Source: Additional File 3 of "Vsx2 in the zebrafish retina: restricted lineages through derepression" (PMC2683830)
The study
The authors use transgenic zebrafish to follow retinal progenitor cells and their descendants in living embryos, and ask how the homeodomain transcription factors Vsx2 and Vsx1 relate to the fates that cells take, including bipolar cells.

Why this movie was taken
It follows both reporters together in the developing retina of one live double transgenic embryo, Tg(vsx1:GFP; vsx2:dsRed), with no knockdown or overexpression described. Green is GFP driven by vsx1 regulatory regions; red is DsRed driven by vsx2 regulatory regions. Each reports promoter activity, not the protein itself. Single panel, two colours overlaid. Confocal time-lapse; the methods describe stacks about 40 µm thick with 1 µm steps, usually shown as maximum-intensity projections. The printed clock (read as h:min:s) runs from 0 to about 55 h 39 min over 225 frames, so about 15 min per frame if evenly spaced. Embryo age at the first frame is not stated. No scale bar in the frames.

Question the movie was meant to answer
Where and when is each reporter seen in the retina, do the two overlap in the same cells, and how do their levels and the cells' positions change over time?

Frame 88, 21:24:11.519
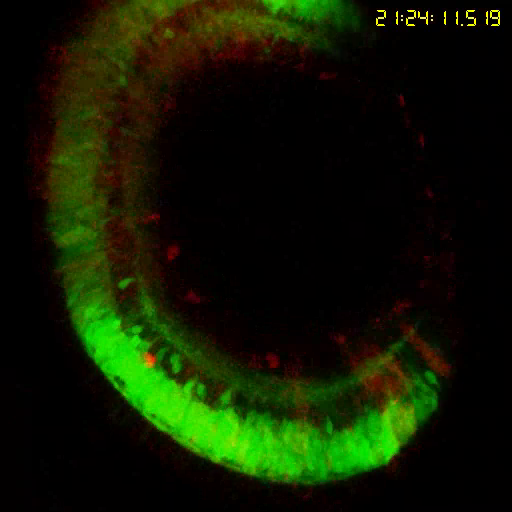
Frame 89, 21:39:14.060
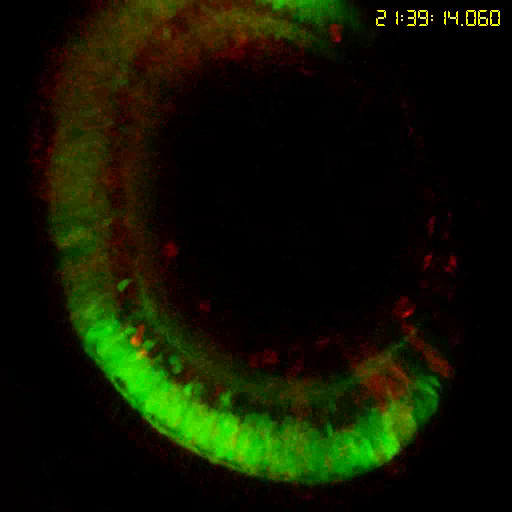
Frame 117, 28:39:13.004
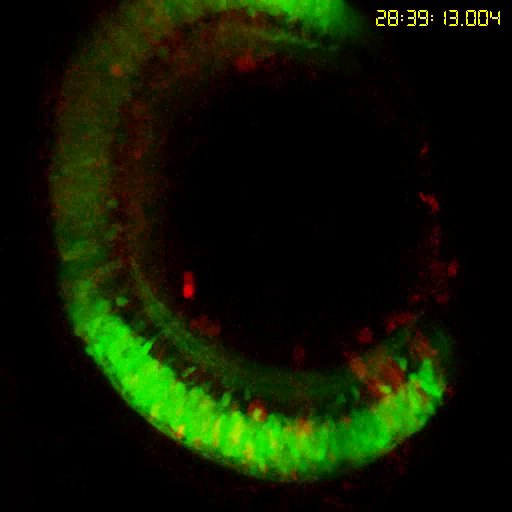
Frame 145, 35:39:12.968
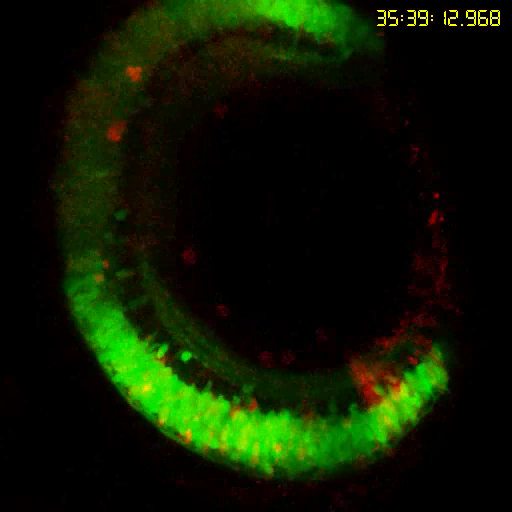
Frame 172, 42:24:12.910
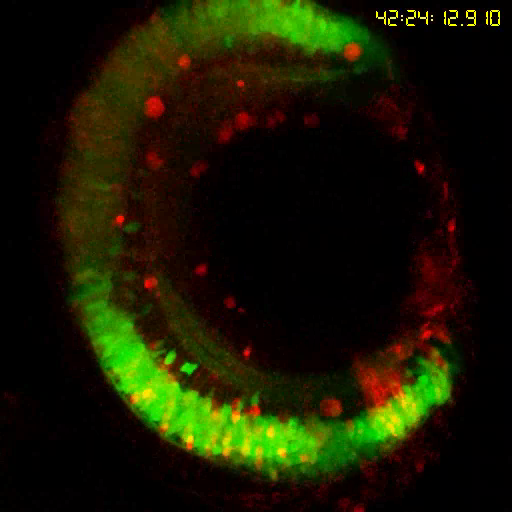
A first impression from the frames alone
DsRed bodies form rings around GFP-positive somata that later reappear intact. Around 28 h 30 min and again near 31 h 39 min, a large rounded DsRed body shows a GFP-positive core. Tracking in the notes links these to displaced somata that are free and bright within about an hour. Phagocytosis normally ends in shrinkage of the target. Inference: a probable microglia wraps and releases a living neuron, or simply lies over it. Transient full wrapping without removal would be a notable form of surveillance.

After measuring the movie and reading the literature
Red rings around green cells: probably colour overlap
In a flattened movie of one fish eye, roaming red cells seem to swallow and release green nerve cells, but each ring is a solid red disc overlapping a smaller green cell, so wrapping is not shown and one followed green cell stayed intact to the end.

The test that would settle this, looking through depth, cannot be run: only a flattened movie of one embryo is available. What can be said is that the apparent rings are not evidence of wrapping.

I measured four visits by red bodies to three green somata, nine frames in all. In colour each looks like a red border round a yellow centre. In red alone, 9 of 9 are filled discs at half-maximum. All nine core-to-annulus values, 0.97-1.23, lie inside the 0.93-1.29 seen for bodies with no soma beneath. Planted half-depth holes fall to 0.72, so a strong hole would show; a shallow one might not. The yellow centre is a smaller green cell added to a larger red disc, and free green somata carry almost no red.

Survival is firm for one soma of three. Soma B, covered in four frames over two visits, is found in every frame from 126 to the last, about 21.7 h after its last measured cover, once two field jumps are corrected. Soma C was followed only briefly afterwards, and soma A merged with its neighbours.

Some measurements cut against a mere overlay. Soma B's green halves at frame 138 and recovers by the next frame, which JPEG simulation does not explain. Cellular green is lower under bodies, though diffuse green is not. At frame 136 the soma is a crescent beside the body. But clean dimming occurs in one of four visits, and soma C does not dim. Pushing at contact is a reasonable inference; its cause is untested. Soma B's coverage is no clearer than chance in two rough nulls.

Nor is enclosure excluded. In a maximum projection a shell adds red over its contents; a sharply imaged shell would give about 1.14, as observed.

The source text has no match for microglia, macrophage, phagocyt or engulf. Figure 6 shows the bodies without comment; Figures 4 and 5 do not address them. Their place and timing fit phagocyte precursors entering the zebrafish retina, but no marker identifies them.

The nearest paper opened describes reversible full envelopment of neurons in prion-infected mouse slices. Aborted cups on apoptotic neurons are common in zebrafish brain. Only the setting would be new, and the event itself is not demonstrated. I judge the ring an overlay effect, contact plausible, and wrapping unproven.

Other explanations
1. Full wrapping and release of a living soma (about 8%). For: soma inside the outline, reversible GFP loss in 1 of 4 visits, soma B intact later. Against: no red deficit in 9 of 9 frames, no dimming of soma C, no z-data, 15-min sampling.

2. Partial cup or indentation at contact (about 13%). For: crescent at frame 136, lower cellular green under bodies. Against: the green cell bends round the red one; no red cup is resolved.

3. Ingested GFP debris (under 2% for soma B). Against: the core stays at the soma position. For soma C this is less secure, as its later track is short.

4. Bleed-through or compression (under 2%). Against: free soma B has no red; JPEG simulation leaves green unchanged. The movie's actual codec was not tested.

5. Opaque rendering hiding green. Against: diffuse green is unchanged. Not excluded for a single soma.

6. Bodies are displaced Vsx2:DsRed neurons. Against: they shift by cell diameters between frames and also lie toward the lens. No phagocyte marker exists here.

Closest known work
Nearest: PMC12782555 (opened, passages). Reactive microglia in prion-infected mouse slices contact neuronal somata for minutes to hours; full envelopment often reverses without phagocytosis. Same: the proposed event. Differs: mouse, disease, marked cells, resolved envelopment. What would be new here is only the setting, a developing zebrafish retina, and envelopment itself is unshown.

PMC11601909 (opened, passages): partial envelopment of viable neurons in prion disease; very rare in controls.

PMC9674339 (opened, passages): zebrafish brain microglia make about 10 phagocytic cups per hour, about 40% aborted. Differs: apoptotic targets.

PMC8651297 (opened, passages): microglial precursors enter the zebrafish retina from hyaloid vessels through neurogenic regions, increasing from 32 to 54 hpf; fits the bodies, with no soma wrapping in the passages read.

PMC9837165 (not opened, abstract only): trogocytosis in macaque retina.

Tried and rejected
Red-hole search with planted-hole controls, now on all 9 frames: none at half-maximum. Core moving with the body: no for soma B. Coverage against rotation nulls, all and mobile-only bodies: inconclusive, 0.17 and 0.16. General dimming of covered somata: not general, 1 of 4 visits. Crosstalk, JPEG compression and general occlusion: not supported. An earlier statement that overlaps last at most three frames was wrong for soma C, whose core red stays raised for five frames, 116-120. Soma A's later track was discarded. Low green ratios in a check may partly reflect neighbour movement.

